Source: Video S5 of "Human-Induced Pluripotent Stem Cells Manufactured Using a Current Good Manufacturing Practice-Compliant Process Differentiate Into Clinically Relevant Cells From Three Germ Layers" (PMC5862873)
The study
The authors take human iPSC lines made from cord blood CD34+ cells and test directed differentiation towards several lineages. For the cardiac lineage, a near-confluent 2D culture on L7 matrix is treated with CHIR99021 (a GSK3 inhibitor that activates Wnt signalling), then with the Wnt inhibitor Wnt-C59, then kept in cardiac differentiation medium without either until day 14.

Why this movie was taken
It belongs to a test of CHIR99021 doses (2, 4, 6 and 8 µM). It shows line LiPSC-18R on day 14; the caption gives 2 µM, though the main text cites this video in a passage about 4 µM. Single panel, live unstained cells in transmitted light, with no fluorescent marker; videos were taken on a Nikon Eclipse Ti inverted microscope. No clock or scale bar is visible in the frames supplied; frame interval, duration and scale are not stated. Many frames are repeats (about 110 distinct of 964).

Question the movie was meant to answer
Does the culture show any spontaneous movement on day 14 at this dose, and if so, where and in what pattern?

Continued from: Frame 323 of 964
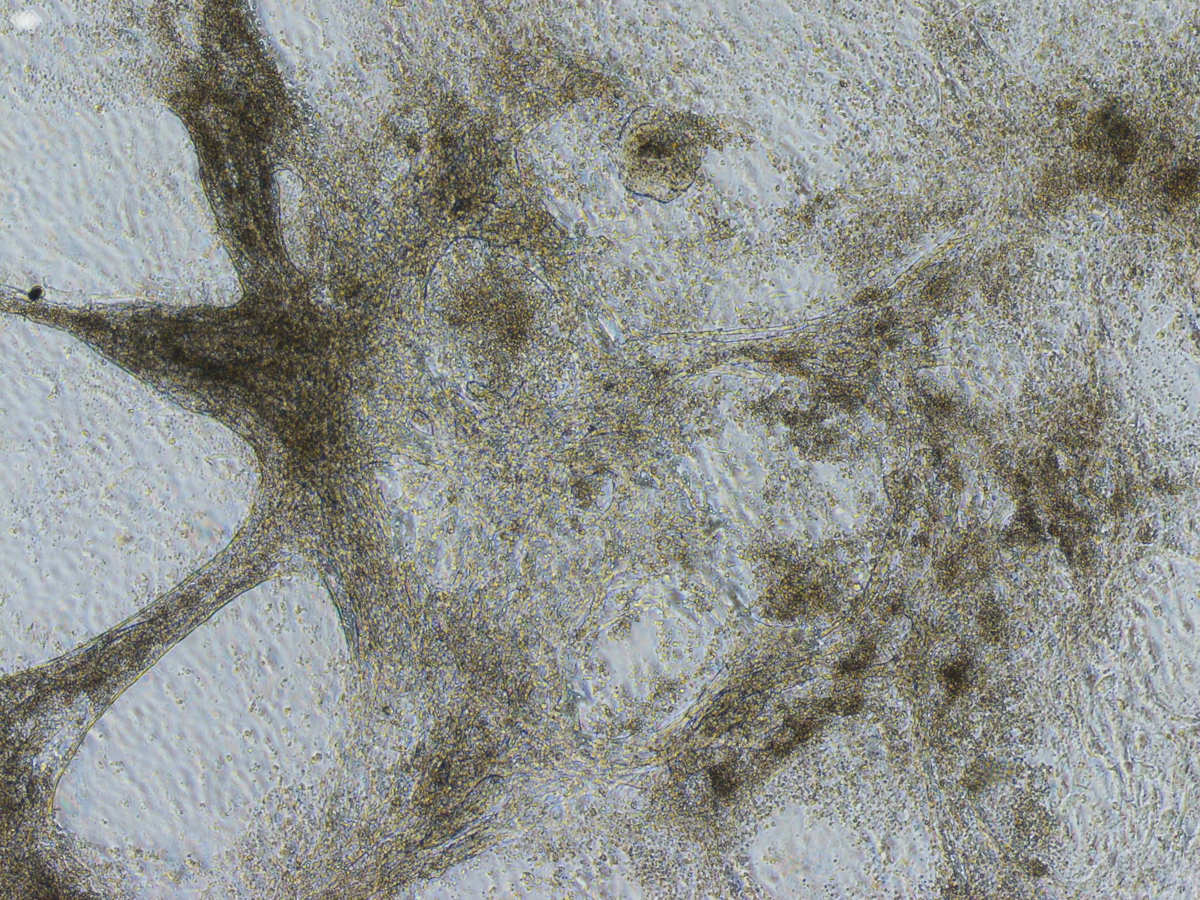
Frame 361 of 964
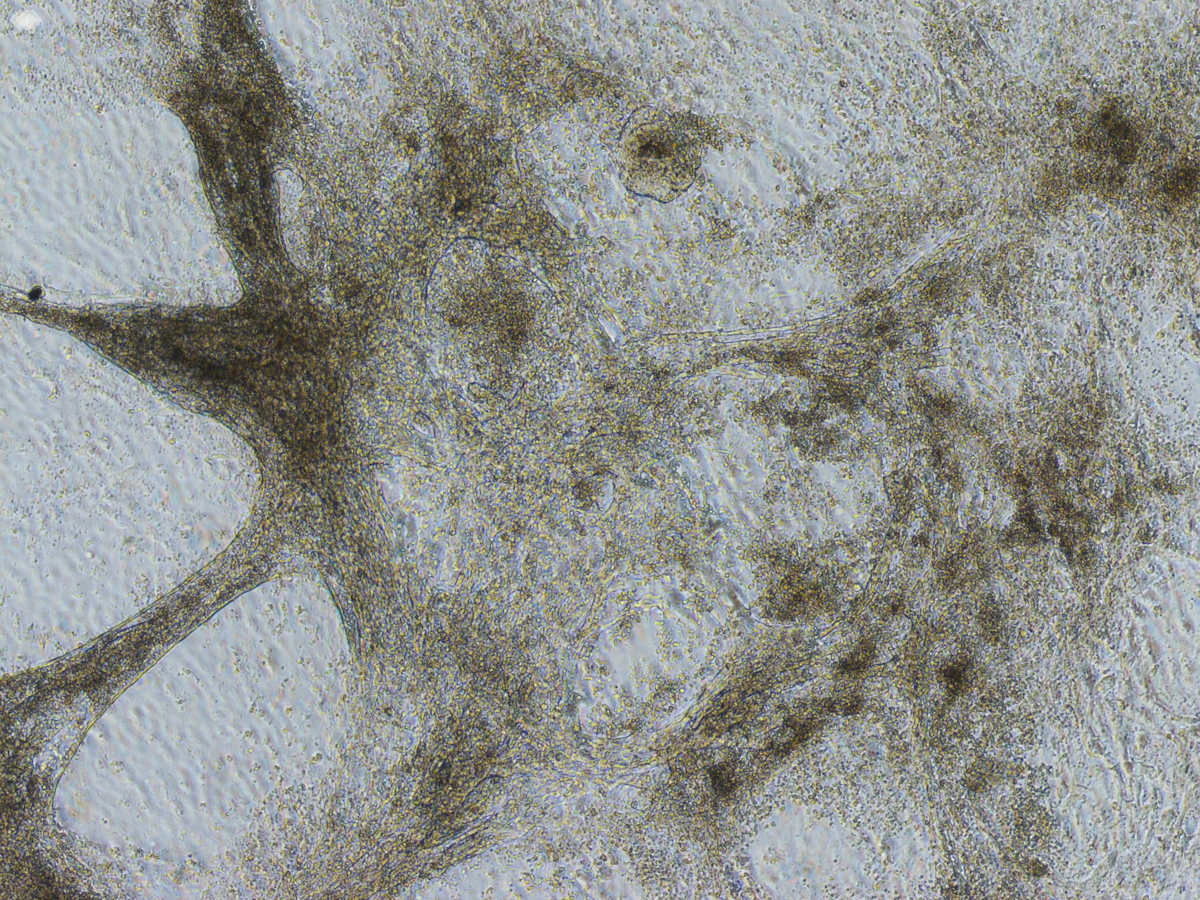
The sheet contracts inward once more. From rest, the flank, the arched margin and the narrow oval opening are drawn into the sheet, and the small clump with its ring-like opening follows by less. The dense patch between the arched gap and the pale gap remains nearly fixed, as does the tissue beyond the pale gap, so the shortening is concentrated between the flank and the dense patch.

Inward stroke, recoil, outward pull, relaxation and inward stroke again now form a repeating sequence, at places that stay the same each time. Regularly fired action potentials in coupled cardiomyocytes would produce this; stromal cells contract too slowly and irregularly to be a likely source. The trunk's junction shifts only slightly during this stroke, so its main pulse comes with the outward pull. With only five or six stored moments per cycle, the true order of events could still be distorted.

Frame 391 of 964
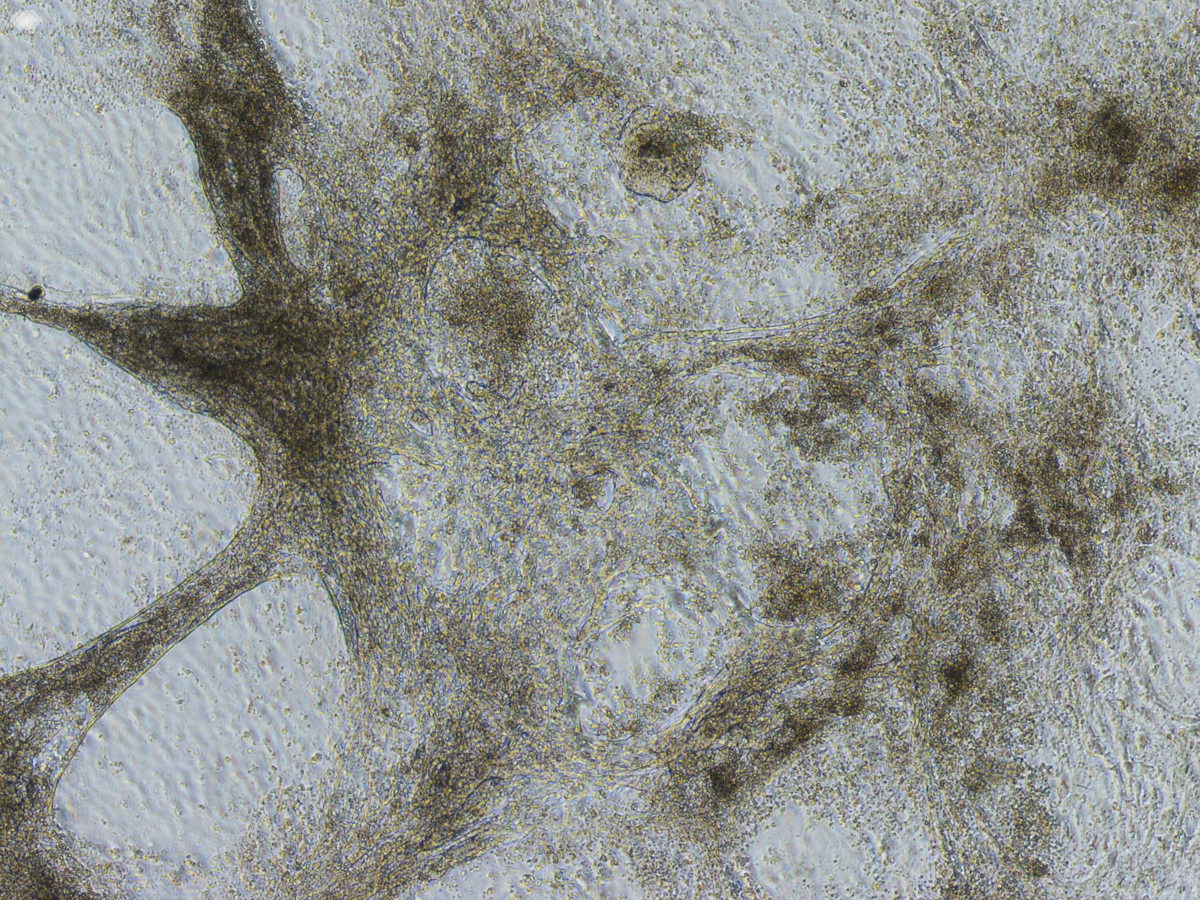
The sheet lets go of its inward stroke, and the next outward pull begins. The flank returns almost to rest, then by the end the dense patch between the arched gap and the pale gap has moved about half its usual distance away from it, and the tissue on the pale gap's far side has started outward too. The trunk's junction also shifts part of the way toward its spike.

That cord, sheet and gap margins start together, within one stored step, suggests excitation reaching all of them in quick succession, as gap junctions would allow, or one contracting region dragging the rest through their mechanical links. These cannot be separated without a voltage or calcium signal. The thin sheet moves farthest, probably because it is softer; the anchored cord moves less.

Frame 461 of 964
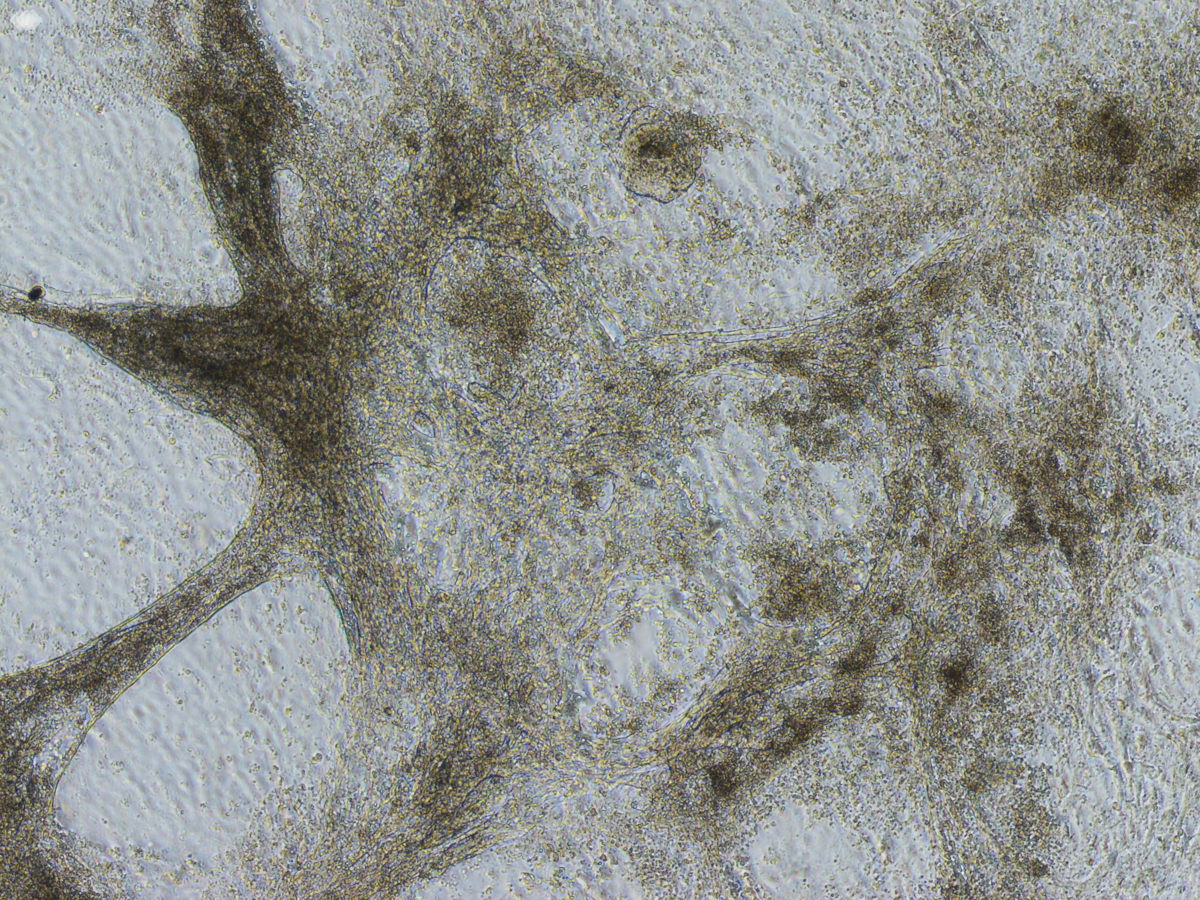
The tissue runs through most of another cycle. The outward pull grows as the dense patch between the arched gap and the pale gap moves away from the flank; the patch then returns to rest, and by the end the flank and the narrow oval opening are drawn inward into the sheet. The compact rounded clump across the sheet and the scattered clumps beyond the pale gap move far less.

The outward pull looks smaller than the earlier two. A weaker contraction is possible, but the stored moment may simply have missed the peak. The inward stroke that follows is almost as large as before, so there is no sign of the tissue tiring. The alternation of two opposite displacements at fixed places continues to favour two groups of contracting cells, or one group whose pull is answered by its neighbours, over a single patch twitching alone.

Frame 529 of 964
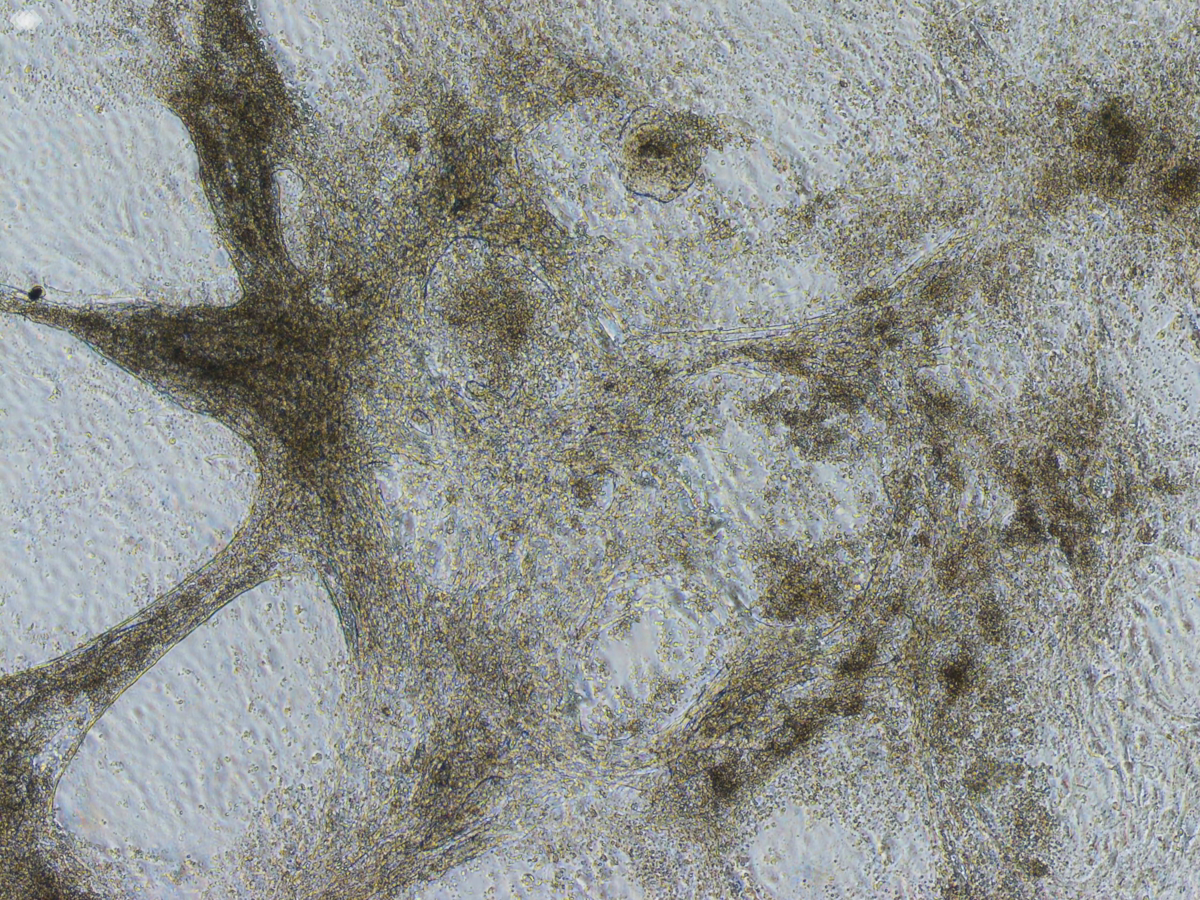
The tissue recoils from the inward stroke, rests, and then shows part of an outward pull. The flank slips back into place, and at the end the dense patch between the arched gap and the pale gap has moved about a third of its usual distance from it. The slender cord that bridges two gaps is displaced only slightly, so the cords' outlines barely change even while the sheet beside them moves.

The rhythm puts a full outward pull near this point, so its peak probably fell between stored moments; a weaker beat is the alternative. That is a useful warning about amplitude, because one low value need not mean weak muscle. The cords' small response is expected if they are thick and stiff, since the same force strains a thick strand less than a thin sheet. Their curved margins still reflect steady tension, on which the pulses are superimposed.

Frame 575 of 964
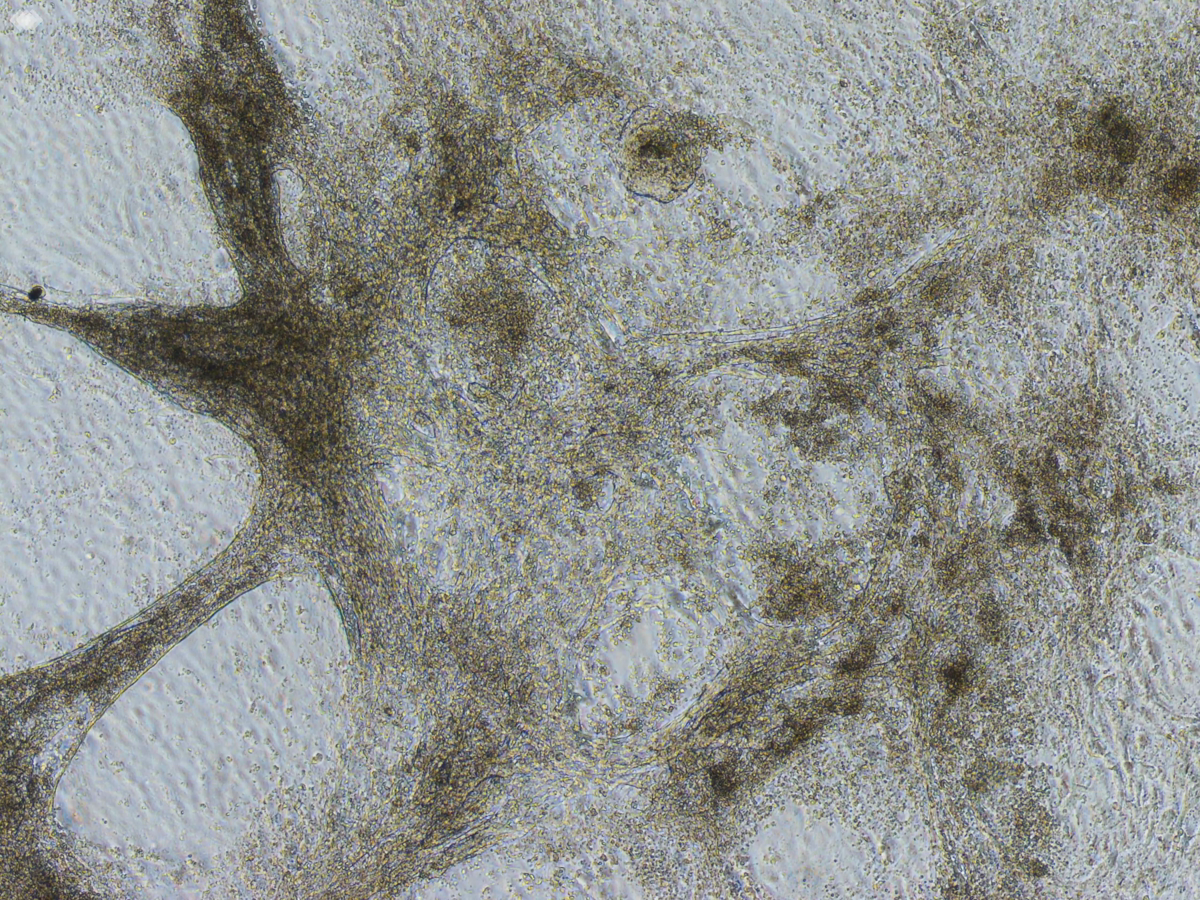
The tissue comes to rest and the sheet then contracts inward again. First the dense patch between the arched gap and the pale gap settles back toward the flank. By the end the flank, the narrow oval opening and, less strongly, the small clump and the dome-like patch beside the trunk have moved together into the sheet. The dome's outline shifts with its neighbours, which explains its slightly altered look.

The stroke has the same direction and nearly the same size as the earlier inward strokes, so the beat repeats with little change in form. Cells under a shared pacemaker, coupled by gap junctions, would give such constancy. The dome is carried along by the sheet and expands slightly in area, so it may be a compliant, non-contracting island, although contraction within it cannot be judged from surface motion alone.

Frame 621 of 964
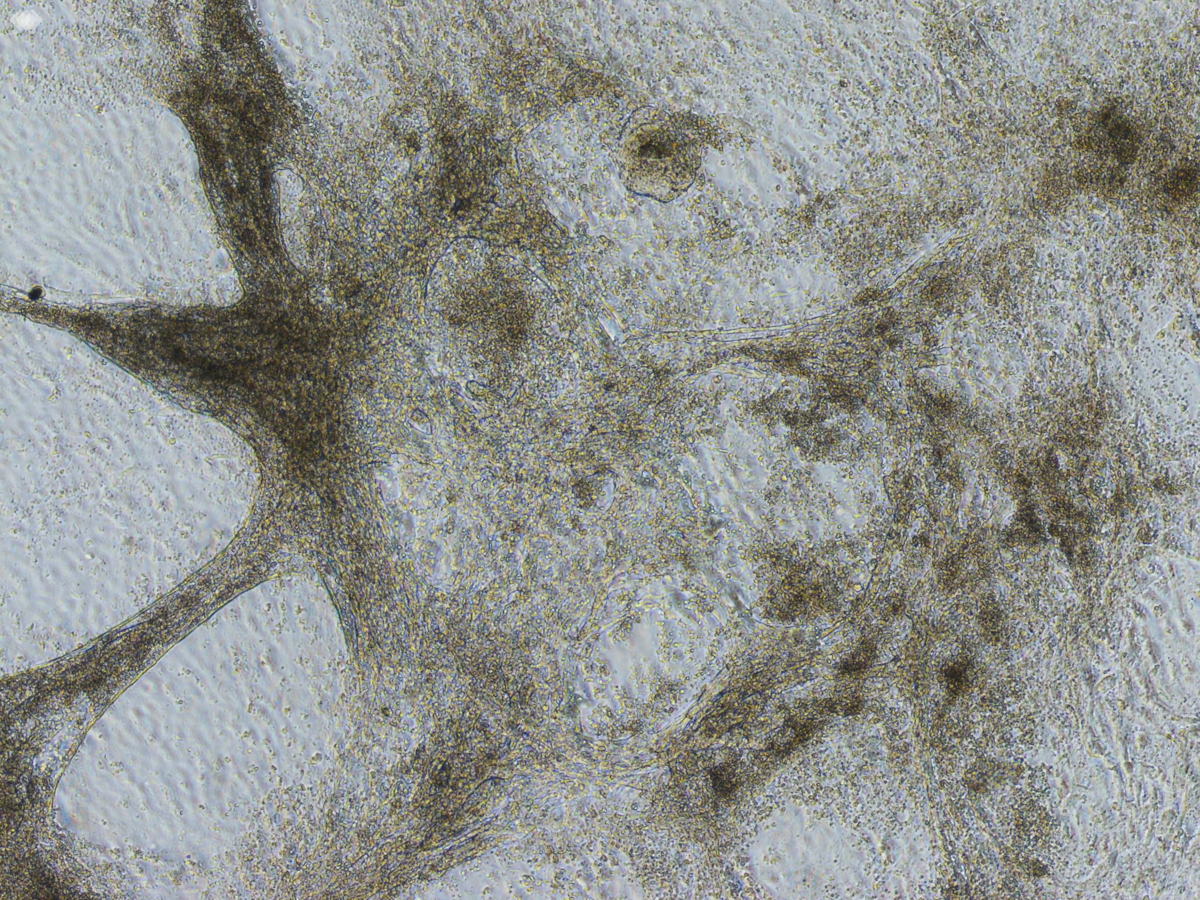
The sheet releases its inward stroke and starts to be pulled outward. The flank recoils past rest toward the trunk, and by the end the dense patch between the arched gap and the pale gap has moved about half its full distance the other way. The openings do not keep their spacing: the flank and narrow oval opening move apart from the dense patch, so the sheet between them lengthens.

This is the same order as before: inward stroke, recoil beyond rest, outward pull. The flank shifting toward the trunk while the far sheet moves away makes simple drift impossible, because drift would carry both in one direction. Shortening on the trunk side and around the sheet, with the sheet between stretched passively, remains the best reading. It shows rhythmic force but not the proportion of cardiomyocytes, since a minority can drag inactive cells along.

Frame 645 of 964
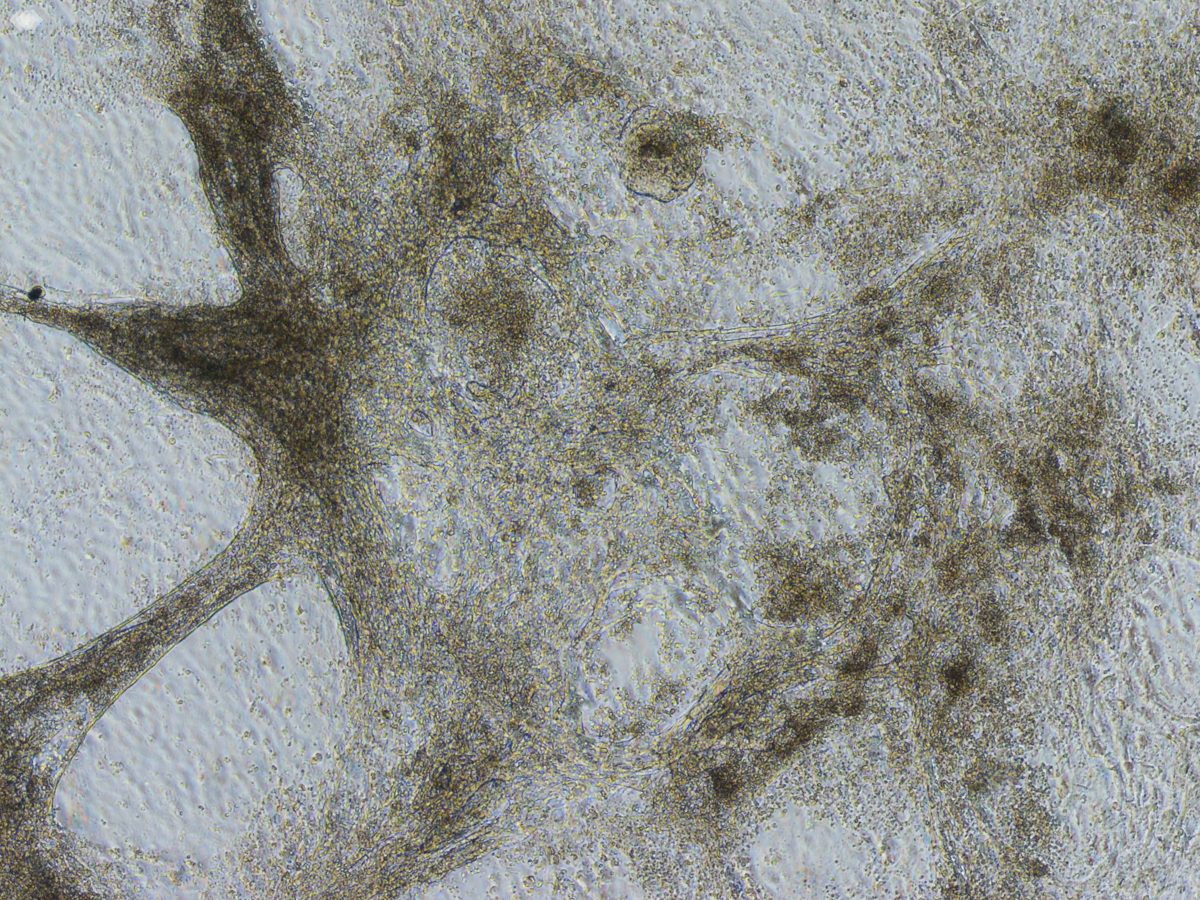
The outward pull reaches its full size. The dense patch between the arched gap and the pale gap is carried from the flank as far as at any time so far, the tissue on the pale gap's far side moves outward and the gap opens wider. The trunk's junction moves toward the tip of its spike, which shortens by a little under 1%, so this is a movement of cord and sheet together.

The gap widens because its far side travels farther than its cord-facing rim. The sheet between flank and rim is therefore stretched, not shortened, and the force must come from around it: the cords, the sheet's outer parts, or both. Relaxation of tone within the sheet could contribute. Full recovery of amplitude after the smaller outward movements argues that those were badly sampled rather than weak beats, as expected if the same cells are excited each time.

